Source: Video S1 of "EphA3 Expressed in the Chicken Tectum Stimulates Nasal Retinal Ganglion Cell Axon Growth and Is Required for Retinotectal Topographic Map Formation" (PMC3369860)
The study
The authors culture pieces of nasal or temporal retina from 6-7-day chicken embryos and test how retinal ganglion cell axons respond to the extracellular part of EphA3, including when it is displayed on other cells.

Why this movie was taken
It is the control for the contact assay. A nasal retinal explant is co-cultured with HEK293 cells stably expressing only membrane-targeted EGFP (EGFP-F, no EphA3), on poly-L-lysine and laminin. Filming began after 12 h of co-culture. Imaging is grey phase contrast, so EGFP is not seen as colour. One image every 3 min, 147 min in total; no clock or scale bar is visible in the frames supplied. According to the legends, each video is shown successively in three versions: unmarked, with a circle marking the growth cones, and with the circle plus darkened surroundings. So time should restart with each version, and the circle and darkening are added graphics. Where each version starts is not stated.

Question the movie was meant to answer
How does a nasal growth cone behave when it touches control HEK293 cells?

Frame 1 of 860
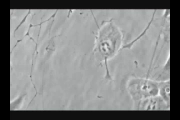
Retinal ganglion cell axons are navigating a laminin-coated surface shared with HEK293 cells. Each axon is led by a growth cone, where actin-driven filopodia and lamellipodia explore, integrins typically grip laminin, and microtubules advance behind to consolidate new shaft. Contact with another cell adds a second set of cues: adhesion can let the growth cone climb on, whereas repulsive signalling collapses its actin and makes it retreat. Nasal axons are known to carry abundant ephrin-As, which can bind EphA3. These HEK293 cells display only membrane EGFP, so the movie tests what contact does without added EphA3.

Contact already seems to be under way. A thick axon ends in a spread, pointed growth cone at the flank of the isolated, flattened HEK293 cell, its tip touching or nearly touching the cell's thin margin. The splayed tip suggests it has not collapsed, though one frame cannot show whether it is advancing. A second process leaves the cell's opposite side and ends in a fanned growth cone; it is probably the axon that meets the cell from above, having crossed it, but the path across is hidden. Another axon reaches the neighbouring HEK293 cluster, and thin, beaded axons form a branching network farther away.

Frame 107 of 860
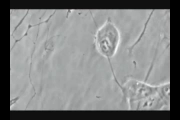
The growth cone leaving the lower side of the isolated HEK293 cell has advanced across the laminin to the neighbouring cluster, and contact does not stop it for good. It arrives early, stays at the cluster's edge for much of the interval, then spreads along that margin with its shaft still intact. The pause probably reflects actin reorganising at new adhesions before microtubules follow. The cluster's corner also changes shape and extends toward the axon, so both partners help make the contact.

The thick axon at the isolated cell's flank behaves differently. Its tip holds the margin for about 20 min, thins and lets go, reaches the margin again for a few minutes, then withdraws and ends in a small forked growth cone pointing past it. Meanwhile the HEK293 cell draws in its thin margins and becomes taller, with a brighter phase halo, so weakened adhesion or axonal tension could explain this as well as a contact response. Without EphA3 on these cells, losing contact does not show EphA3-type repulsion.

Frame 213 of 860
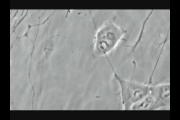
Contact with the control HEK293 cells still does not drive the growth cones into lasting retreat. The axon that reached the cluster keeps growing along its margin, its tip moving farther along the edge. The HEK293 cell spreads up against the shaft, and by the end its corner is drawn out to a kink in the axon. This suggests adhesion bearing tension. N-cadherin is a candidate, since HEK293 cells make it on their own (PMC5936767), but phase contrast cannot identify the molecules.

The thick axon first probes past the isolated cell, then turns back and touches its flank for about 25 min. Late in that contact it splits into two thin branches: one stays fixed to the cell, while the other meets a side branch sent out by the neighbouring axon and parts from it within about 5 min. Both then shorten, leaving a forked tip with one process still pointing at the cell. Renewed contact weakens a lasting-repulsion reading of the earlier withdrawal; competing adhesions and the HEK293 cell's own shifting margin could explain these cycles. The neighbouring axon stays attached to the cluster as its edge remodels.

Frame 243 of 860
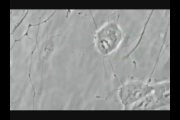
The growth cones keep exploring around the control cells without lasting collapse. The thick axon loses its side branch toward the isolated HEK293 cell, then consolidates into a single leader that extends over laminin past the cell's lower flank. Losing one branch while another extends is typical of growth cone steering: filopodia compete, and microtubules probably stabilise the one with better grip.

At the cluster, the HEK293 cell draws back its extended corner late in the interval and the axon straightens, leaving a swelling near the former kink. This supports the earlier idea of an adhesion under tension. The axon still reaches the cell, and a thin process now extends from that contact onto open laminin; it could be an axon branch or a HEK293 retraction fibre. The other axon's tip condenses into a bulb as the cluster edge recedes, yet stays tethered, which argues against full detachment.

The faint outline and the fine process just below the isolated cell in the last frame belong to the next showing fading in, not to new growth.

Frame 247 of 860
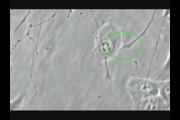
The system has not suddenly rearranged: the recording has gone back to its start, now with the authors' circle, and the brief overlap of old and new cells is a video cross-fade. The isolated HEK293 cell is flat again, the fanned growth cone is back just below it, and the cluster has not yet met that axon.

The circle marks the thick axon's growth cone, spread and touching the HEK293 cell's thin margin, so this is the contact the authors chose to follow.

Setting start beside finish gives the net result. Over about 147 min this growth cone went from contact at the flank to laminin past the cell's lower side, while the HEK293 cell drew in and thickened. Having withdrawn, turned back and moved on in between, it shows that contact with an EphA3-free HEK293 surface did not end this axon's growth; which surface molecules it felt is unknown.

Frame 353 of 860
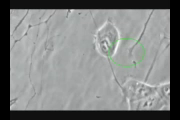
The marked growth cone withdraws in steps and then regrows, so losing the HEK293 cell's surface is not a lasting collapse. In this replay of roughly the first 67 min, its spread tip first narrows while still touching the cell. At about 20 min the growth cone body pulls back along the shaft, leaving a faint thread toward the margin. The tip then thickens and meets the margin again for a few minutes, between about 35 and 40 min, before it lets go, so the cell's surface still accepts it. Finally a forked tip extends over laminin along a new course past the cell. Actin protrusion has probably resumed where grip is better, with microtubules following.

Near the cluster, two axons run separately, then meet close to its edge and join over a longer stretch. This resembles zippering, which in mouse olfactory axons reflects a balance between axon-axon adhesion and axon tension (PMC5478281); the molecules here are unidentified.

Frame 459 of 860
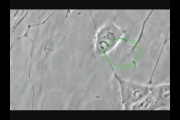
The marked growth cone turns back and touches the isolated HEK293 cell again, so its earlier withdrawal left no lasting aversion to that surface. This replays roughly 67 to 132 min. The cone first extends past the cell, then its tip bends round over several images until a tapered process reaches the flank. Contact lasts about 25 min, the last part of it as a long, thin strand, before the tip shortens to a fork with one fine process still pointing at the cell. The strand probably held by adhesion under tension. The HEK293 cell's margin slants away as contact ends, so its own movement may contribute to the release.

While the strand holds, the marked axon also sends a fine branch the other way, which meets a side branch of the neighbouring axon for about 5 min. Both soon withdraw, so the axon samples cell and axon surfaces together and keeps neither.

At the cluster, a ruffling lamella spreads to the other axon's shaft and fills the angle beside its kink, showing that the HEK293 cell actively builds this contact.

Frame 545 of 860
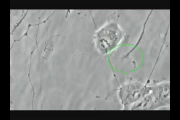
The marked growth cone ends the recording on laminin with its shaft intact, after its long second touch on the isolated HEK293 cell. In this replay of roughly the last 15 min, the fork loses its cell-directed process and one leader extends over laminin past the lower flank. Its fine leading filament then shortens to a small fan and the tip nearly holds its place while the shaft behind it stays thick. That fits filopodial turnover with microtubules probably holding the gain, rather than collapse.

At the cluster, the corner grips the kinked axon for the first 9 min or so, then pulls back within about 5 min as the axon straightens, leaving a bead. HEK293 contractility has probably exceeded corner adhesion, though the axon remains attached. The thin process extending from that contact lies well outside the cell's earlier margin, which favours an axon branch over a retraction fibre.

The stillness that follows is the last image held, not cells coming to rest.

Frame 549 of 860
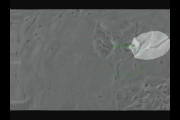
The cells have not jumped or collapsed. The recording is returning to its first image for the third showing, now with the surroundings darkened around the marked growth cone. The isolated HEK293 cell again has its elongated, flattened outline instead of the compact, bright-edged form it reached by the end, and the other growth cone is back on laminin just below it, short of the cluster. The bright oval picks out the thick axon's tip near the HEK293 cell's flank, so the authors' chosen event is again this early contact with a control cell.

The transition displaces and distorts the new image over traces of the last one, so neither the angle at which the axon seems to approach the cell nor the jagged end of the oval says anything about the growth cone.

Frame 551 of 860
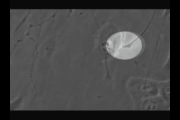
The cells show no new behaviour here; the third showing has settled onto the recording's first image. The marked growth cone is open and wedge-shaped, its tapered tip meeting the thin margin of the isolated HEK293 cell while a broad web joins the tip to the thick shaft, which approaches the cell obliquely. That web is probably an actin-supported lamellipodium gripping laminin, so at this early contact the growth cone has not collapsed. The HEK293 cell is spread thin on the side it touches, so the contact seen here is with a flat cell edge rather than the thick cell body.

The other growth cone is again fanned on laminin below that cell, and a separate thin axon already reaches the cluster.

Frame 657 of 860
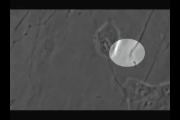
The marked growth cone and the control HEK293 cell separate gradually, and the axon then regrows along a new course; this is the first hour or so shown a third time. At first the cell's margin comes to a shallow point where the axon tip meets it. That point smooths out as the growth cone narrows and its body draws back, so the two surfaces were probably adhering and pulling on each other. The tip tapers, briefly reaches the margin once more, and then shortens. A faint forked tip spreads over laminin, and the end of the axon turns from facing the cell to running past it. The cell also draws in and thickens, but the flank facing the axon shifts only slightly compared with the gap that opens, so most of the separation comes from the axon.

The other axon reaches the cluster within about 20 min, first with a slack bend. It then straightens between the two HEK293 contacts, suggesting that tension builds once its tip is anchored.

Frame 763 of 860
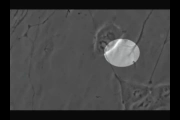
The marked growth cone and the control HEK293 cell shape their long second contact from both sides, in this third showing of roughly 70 to 135 min. The growth cone first forks over laminin, then its cell-directed side wins and tapers toward the flank. As it arrives, the cell's lower margin has drawn back to leave a blunt corner facing the tip, and the growth cone spreads against that corner. Only about 10 min later does the margin fill out toward the axon, and it slants away just as the axon lets go. The margin fluctuates anyway, but this timing suggests that local HEK293 spreading helps hold a contact already made and its retraction helps end it.

The axon does not release cleanly. Its thicker part thins to a taut thread still fixed to the margin, so the tip adhesion probably outlasts the actin and microtubule support behind it. Contact lasts about 25 min in all. Afterward a forked tip remains on laminin, one fine process still facing the cell, with no lasting collapse.

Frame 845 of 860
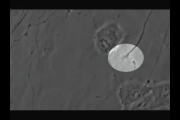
The marked growth cone turns exploratory ground into axon. In this third showing of roughly the last 12 min, thick shaft fills in over laminin where only a faint forked tip lay, mostly within the first 8 min or so, probably as microtubules invade the side with better grip. The tip, a small fan, then nearly holds its place, so the late gain is mainly consolidation. The HEK293 cell's facing margin stays about where it was and bears short spikes, so its retreat does not explain this gain.

At the cluster, the corner rounds up and the axon straightens, while the other axon keeps a thin tether ahead of its swollen end. The final stillness is again the held last image.

Overall, this nasal growth cone held one long early contact with the control cell, touched it again briefly, and later held a second long contact; it let go each time and kept its axon. HEK293 contact permits withdrawal without lasting collapse, so EphA3 effects must be judged against that baseline, and this is one growth cone.

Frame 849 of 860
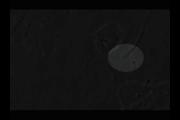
The cells do nothing new here: the held last image is fading to black, so the disappearance of the fine axons and HEK293 margins is lost image contrast, not retraction or cell death. While it can still be seen, the marked growth cone keeps the same small tip on laminin past the isolated HEK293 cell, with its shaft intact, and the other axon's swollen end stays at the cluster.

The recording therefore stops with the marked axon off the control cell but not collapsed. It cannot show whether this growth cone would later have touched the cell again, grown on or stalled.

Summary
Nasal retinal axons advance when growth cone actin protrudes, adhesions to laminin or cells grip, and microtubules probably consolidate the path behind. The recording is one 147-min sequence shown three times; times are estimated from playback. At 0 min the marked growth cone is spread against the thin margin of an isolated control HEK293 cell. It narrows and lets go at about 20 min, meets the margin again for a few minutes between about 35 and 40 min, withdraws, then forks over laminin by about an hour. The HEK293 cell draws in and thickens meanwhile, but its facing flank moves little. At about 100 min the growth cone turns back and touches the flank for about 25 min, thins to a strand and lets go, while a second fine branch briefly meets a side branch of a neighbouring axon. In the last 15 min one leader becomes thick shaft past the cell's lower flank, and the tip then nearly holds its place. A second growth cone reaches the HEK293 cluster within about 20 min and stays attached as the cluster's corner spreads onto its shaft, kinks it and pulls back. Near the cluster two more axons join side by side, and an axon end there later condenses into a bulb but stays tethered.

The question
The movie answers partly. The marked nasal growth cone touches a control HEK293 cell, lets go, touches it again briefly, withdraws, regrows, holds a second long contact and lets go without lasting collapse. Frame 1 shows the first contact, frames 247–353 and 551–657 the separation, brief touch and regrowth, frames 353–459 and 657–763 the second long contact, and frame 545 the intact axon on laminin. Another growth cone reaches the cluster and stays (frames 1–243). Contact with EphA3-free cells therefore permits exploration, attachment and temporary withdrawal. The replays add no independent cases, filming starts with contact already made, and the HEK293 margin moves, as HEK293 outlines also do in the companion movie with EphA3, so neither frequency nor the cause of release is established. Some collapse is normal without EphA3: in another assay about a quarter of chick retinal growth cones were collapsed with a control protein (PMC5517148).

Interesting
1. The HEK293 margin fills out about 10 min into the second long touch and slants away at release, while a thin strand outlasts the thicker tip (frames 657–763). The target cell may help set contact duration through adhesion and contractility. Confidence is low to moderate. Test by inhibiting HEK293 contractility before co-culture, with membrane labels and faster imaging.

2. The cluster's corner kinks an axon, then retracts as the axon straightens, leaving a swelling; a thin process appears beyond the contact (frames 107–243). Mechanical tension is likely; that it promotes branching is a guess, and a retraction fibre remains possible. HEK293 cells also make N-cadherin, which promotes branching of rodent neurons grown on them (PMC5936767), so adhesion could matter as much as pulling. Test by comparing HEK293 cells with and without N-cadherin, and by pulling axons with a micropipette while imaging labelled membrane and microtubules.

3. Axons stay at the cluster, whereas the marked one repeatedly leaves the isolated cell. Cell spreading, neighbours or differences between axons could set contact stability. Confidence is low, with so few axons. Test by comparing contact times on single and clustered HEK293 cells with controlled spread area.

